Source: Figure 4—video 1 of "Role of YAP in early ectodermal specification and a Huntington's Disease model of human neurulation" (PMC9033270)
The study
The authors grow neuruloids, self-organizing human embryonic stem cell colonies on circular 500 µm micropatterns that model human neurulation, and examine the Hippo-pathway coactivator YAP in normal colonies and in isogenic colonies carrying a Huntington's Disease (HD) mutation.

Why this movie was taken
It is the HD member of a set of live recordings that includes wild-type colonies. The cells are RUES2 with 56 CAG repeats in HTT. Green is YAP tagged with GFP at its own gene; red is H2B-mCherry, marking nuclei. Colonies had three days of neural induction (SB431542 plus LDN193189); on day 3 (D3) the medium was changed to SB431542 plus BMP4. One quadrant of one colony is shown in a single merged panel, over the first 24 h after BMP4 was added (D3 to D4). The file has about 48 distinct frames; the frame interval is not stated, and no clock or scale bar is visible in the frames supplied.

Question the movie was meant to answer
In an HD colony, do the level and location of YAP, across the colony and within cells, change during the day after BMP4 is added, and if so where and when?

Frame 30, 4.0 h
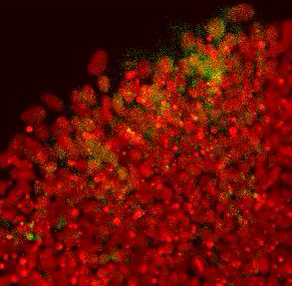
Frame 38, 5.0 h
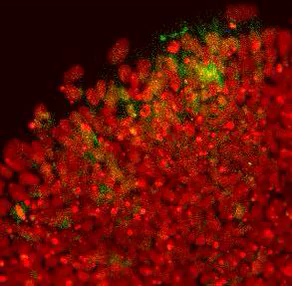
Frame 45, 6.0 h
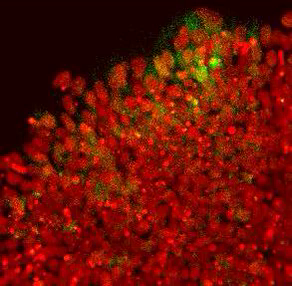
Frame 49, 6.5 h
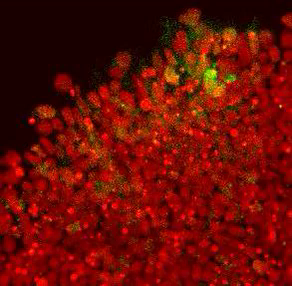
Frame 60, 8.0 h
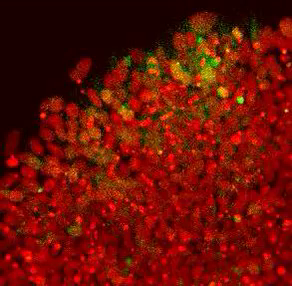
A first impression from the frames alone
The most exposed leading nuclei are the YAP-poor ones, and YAP is detected after they lie back against neighbours. Seen: nuclei standing clear of the colony at about 4-5 h and 6.5-11.7 h show little YAP even when stretched or bent, while nuclei just behind carry more. Nuclei at the rejoined positions (6.0 and 12.3 h) overlap several times more YAP. Established: in many cell types spreading and loss of crowding favour nuclear YAP, so this is opposite to the simple expectation. Inference: high YAP here may need neighbour contact, supracellular tension or a cohesive edge state. Exposed cells may instead be weakly attached or a different cell type.

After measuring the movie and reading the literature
Cells poking out of the colony look YAP-poor
In three stem-cell colonies, nuclei standing clear of the edge usually showed little of the growth regulator YAP, but only one of five followed by hand brightened cleanly on pulling back, and thin cells plus a hidden display cut-off could explain much of that.

After BMP4, YAP rises around a neuruloid's rim. The first reader saw that nuclei standing clear of the rim look red, not yellow, and proposed that YAP needs neighbour contact. That cause is untested: there is no z-stack, membrane or force marker. Of five nuclei followed by hand, one fits, one contradicts and three are ambiguous or weak.

The static half is seen. In HD frames 27-94, 84% of 50 matched standing-clear nucleus-frames, from perhaps 5-8 cells, had less green than nearby nuclei. One wild-type and one TRULI colony agree (80% of 50, 71% of 45), so the pattern is not confined to HD; the first TRULI hours do not agree (25% of 4) (views in 25, 26). The relation is not graded, and at 12-14 h exposed nuclei have the higher green/red ratio.

The temporal half rests on nucleus C. It lies stretched outside the colony until frame 87 and is compact at the edge in frame 90. Its total histone signal is unchanged (33,572 to 32,689), so it is probably the same nucleus; mean green rises from 16 to 63 while a neighbour goes from 53 to 58. The Figure 4 detail videos, a rotated crop of this colony starting near 9.7 h rather than the captioned 18 h, show the same step. Nucleus A argues otherwise: it brightens at frames 38-42 while clear of neighbours. The '6.0 h rejoined' position was already held by a YAP-bright nucleus.

How large is C's step? Background green is exactly zero, so a threshold was subtracted, and noise allows up to about 75 hidden units. Compaction raises histone density 1.29-fold. Compaction and neighbour gain fully explain the step only with 90-106 hidden units, so this test came out slightly against compaction alone. The real excess lies between about 1.05- and 2.9-fold.

I favour thin, spread margin cells whose YAP sits near the display floor and becomes visible when they retract (about 55%). Thinness is inferred from dimness in both colours. Being out of focus is the main alternative. Contact licensing is not supported: cell A, the later exposed positives, and fixed staining with bright stretched outermost cells go against it.

The paper, the only one opened, plots a fall of nuclear YAP in the outermost 10-20 um; I found no mention of protruding cells in the passages read. Several figures, including Figure 4 supplement 1, were not opened. Limited searches found no report of YAP-poor leading cells at such an edge.

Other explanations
1. Neighbour contact, tension or a cohesive edge state licenses nuclear YAP (first reader), about 10%. For: 1 of 5 followed nuclei (C) gains green within one frame of pulling back. Against: A gains it while detached; exposed nuclei at 12-14 h are YAP-rich; TRULI colony's protruding nuclei are still dim; fixed staining shows stretched outermost cells strongly YAP-positive in WT and HD. Untested: contact length and force.

2. Retraction or contractility moves YAP into the nucleus, contact incidental, about 12%. For: C's step coincides with shape change with red conserved. Against: one event; cytoplasm not measurable.

3. A different, low-YAP cell type, about 8%. For: little green around these cells, so overall YAP looks low. Against: C turns positive. Untested: no fate marker.

4. Exposed cells out of the focal plane, about 15%. For: some look smooth and blurred, both channels dim. Against: sharpness similar to neighbours in HD frames 27-94 (1.02; 0.84 in WT), and C's total red is conserved. Untested without z.

5. Misidentified cells or overlying YAP-rich cytoplasm: likely for the 6.0 h case; unlikely for C, which keeps its satellite dots and total red, but not excluded at 30-min sampling.

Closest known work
Only the source, PMC9033270, was opened. Same: edge YAP after BMP4, density dependence, and a plotted fall of nuclear YAP at the outermost rim. Left as new: individual standing-clear nuclei being YAP-dim in live HD, WT and TRULI colonies, and one nucleus that brightens as it retracts.
Leads seen only as search results, not opened: PMC7486942 (fast native YAP exit and re-entry after calcium, contractility change or mitosis; different cells, no edge element in the abstract); PMC11509671 (contractile actin ring around naive hESC colonies and Arp2/3 support nuclear YAP; different state); PMC5868995 (strain drives Yorkie nuclear in Drosophila, opposite expectation).
Searches in checks returned no title or abstract describing YAP-poor leading cells at a stem-cell colony edge; this is a limited search, not proof of absence.

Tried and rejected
A continuous exposure-YAP correlation failed (G/R rho near zero). A check gave no output and was rerun faster as a check. Drift is negligible. Automatic tracking was not used because nuclei move many pixels in 30 min; A, B, C, W and T were placed by hand. W and T rejoining events were not counted because their masks merged with other nuclei. The noise-variance pedestal (75 HD, 48 WT, 60 TRULI) includes read noise and depends on the fit range; the curve is concave, so a lower fit range would give a smaller pedestal and a larger real excess.

